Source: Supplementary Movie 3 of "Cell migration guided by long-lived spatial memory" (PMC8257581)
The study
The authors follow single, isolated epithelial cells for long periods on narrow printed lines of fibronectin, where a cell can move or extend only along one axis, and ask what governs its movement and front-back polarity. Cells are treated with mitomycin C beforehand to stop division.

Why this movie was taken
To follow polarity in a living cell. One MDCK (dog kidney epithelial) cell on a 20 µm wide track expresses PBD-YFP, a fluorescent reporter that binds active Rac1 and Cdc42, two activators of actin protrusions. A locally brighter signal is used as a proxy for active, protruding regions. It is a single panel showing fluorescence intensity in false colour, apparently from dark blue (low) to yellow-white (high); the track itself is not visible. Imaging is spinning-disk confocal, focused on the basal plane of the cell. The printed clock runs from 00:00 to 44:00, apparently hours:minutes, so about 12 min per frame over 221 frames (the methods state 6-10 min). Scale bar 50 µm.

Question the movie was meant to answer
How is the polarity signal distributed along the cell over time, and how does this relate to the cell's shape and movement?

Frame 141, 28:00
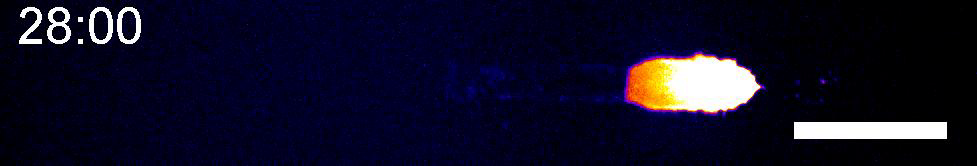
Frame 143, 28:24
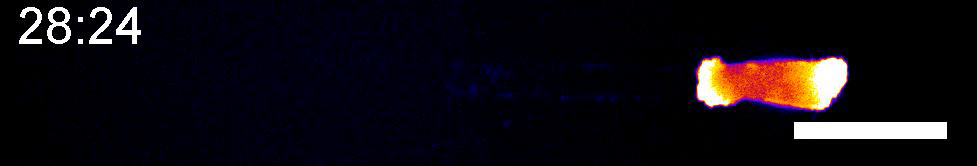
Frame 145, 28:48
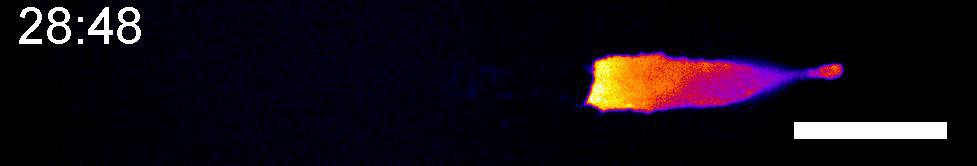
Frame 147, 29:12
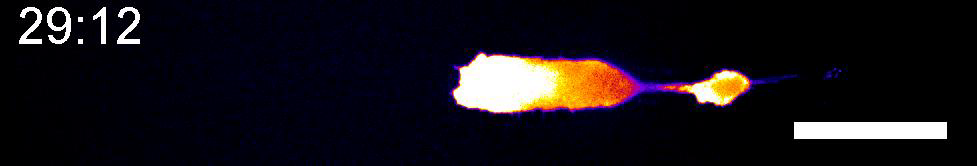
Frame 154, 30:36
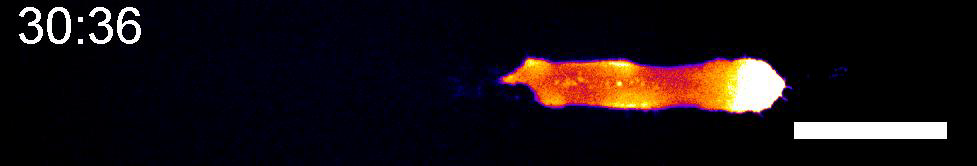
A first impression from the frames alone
Detached tail bulb carries a PBD-rich rim around a dimmer core before it becomes the new front. Seen: at 29:12 the isolated bulb is bright around its edge and brightest on the side facing the body, with a dimmer centre. It rejoins the body by 29:36, and the retracted end is the strongly enriched, advancing front by 30:00. Inference: plain compaction or thickness should brighten the centre most, so a rim favours local Rac1/Cdc42 activity at the membrane of a nearly severed fragment. The bulb may then seed the next front. This weakens the compaction explanation used in the notes. An organelle or vacuole excluding the reporter from the core is an alternative.

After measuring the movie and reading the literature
Cell's trailing bulb is lopsided, not ring-lit
In one cell, for two frames 12 minutes apart, a trailing bulb joined by a thin thread was brightest for a protrusion signal on the side facing the cell as it moved back into the cell; nothing shows that a bright rim chose the next front.

Two tests the claim needs cannot be run here: a volume marker, to show that brightness is Rac1/Cdc42 activity, and a set of dim-core bulbs, to ask whether they predict the next front. There is one such bulb. A looser prediction test gave no support.

A polarised cell on a line is bright for PBD at its front and dim at its rear, as the source paper reports. Does one trailing bulb at 29:12 carry a bright rim that seeds the next front?

The dim patch is real in 147 and 148 and persists at the trailing end in 149. It is not a clean ring. The shell is 1.35-1.52 times the core on most of the 147 bulb but 1.08-1.22 at the outer-lower edge, and open (0.98-1.01) over one sector in 148; 33-55% of the interior is clipped. A closed-basin detector flags neither frame, though it flags 138. A thread still joins the bulb to the cell.

What stands out is direction. The bright side faces the body. Of 106 necked-end frames in this movie only 8 were brighter towards the body, in about five events, some poorly segmented; 147 and 148 are two of the clear ones. The bulb moves towards the body at 78-87 um/h. Over all 106 frames, inward brightness goes weakly with retraction (rho 0.27; frames not independent). Against this, the same end retracted at 145 and 146 while outward-bright, and 2 of 8 inward-bright frames did not retract. The dim core is no darker than the adjoining body, so an empty vacuole is unlikely.

Seeding is not supported. The outer edge was the less bright part until the merger and saturated only afterwards. Movement towards the bulb side followed 3 of 7 inward-bright frames against 20% of others, with one yes and one no from this bulb. Bulbs at 127 and 140 were withdrawn; ends at 46 and 132 became fronts without a dim core.

A similar sequence occurs at 135-139, chosen by eye and not scored by the detector. By inference, the dim core is the cell's ordinary low zone between two active ends, the reversal state the paper describes. Thickness, focus and ruffles remain a serious rival: a running cell in movie 4 has a bright outline and dim interior in frames 63-66, and 0 of 4 necked-end frames in movie 4 were inward-bright.

Fig. 1i and Supplementary Fig. 1 plot PBD along the cell but do not resolve this. Microlane and Rac/Rho wave papers cover the ingredients. What is left as new is one tethered bulb, in one cell, apparently polarised against its parent.

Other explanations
1. Rim seeds the next front (reader's idea), about 8%. Test run: the cell moved >10 um towards the bulb side over 6 frames after 3 of 7 inward-bright frames versus 20% of the other 90, with the two frames of the target bulb giving one yes and one no. Too few and not independent; the rim-specific test is impossible because only one bulb has a dim core. Against: outer edge was the less bright part until after merger. Bulbs at 127 and 140 were withdrawn; ends at 46 and 132 became fronts without a dim core. 
2. Geometry and focus: thick or raised organelle-bearing cytoplasm dim at the basal plane, ruffled edges bright, about 25%. For: puncta in the dim patch at 149; outline in a running cell of movie 4. Against: asymmetric brightness in the direction of motion. Not excluded. 
3. Vacuole or organelle excluding reporter, about 4%: core is as bright as the body, border graded and open. 
4. Display or compression artefact creating the patch, about 3%: it lasts three frames; clipping does exaggerate a flat white rim.

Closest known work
Nearest opened: PMC8257581 (source): same cells, front-high PBD and two-ended reversal; left over is one tethered bulb bright towards its body. PMC7153896 (opened passages): cells on microlanes depolarise, compact and form a new lamellipodium at the opposite end; at a physical barrier, no Rac reporter or bulb in the passages read. PMC7380942 (opened passages): Rac/Rho waves reaching the rear and tail retraction in MDA-MB-231; no such bulb in the passages read. PMC5206284 and PMC2645504 (search openings only, not opened): models of motile lamellipodial fragments and of cell fragmentation.

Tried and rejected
Depth-based rim-to-core score: missed 147 (thread split the mask) and mostly measured edge fall-off; replaced by an inward/outward half comparison that includes 147. That test's neck and width cuts were my choice and were not varied. Rim-bearing bulb as predictor: cannot be tested, one bulb. A body comparison in a check sampled background in 147-148; replaced by axial profiles. Vacuole reading rejected on core brightness. Earlier speed of 80-86 um/h corrected to 78-87. Claim that arrival flips direction dropped.

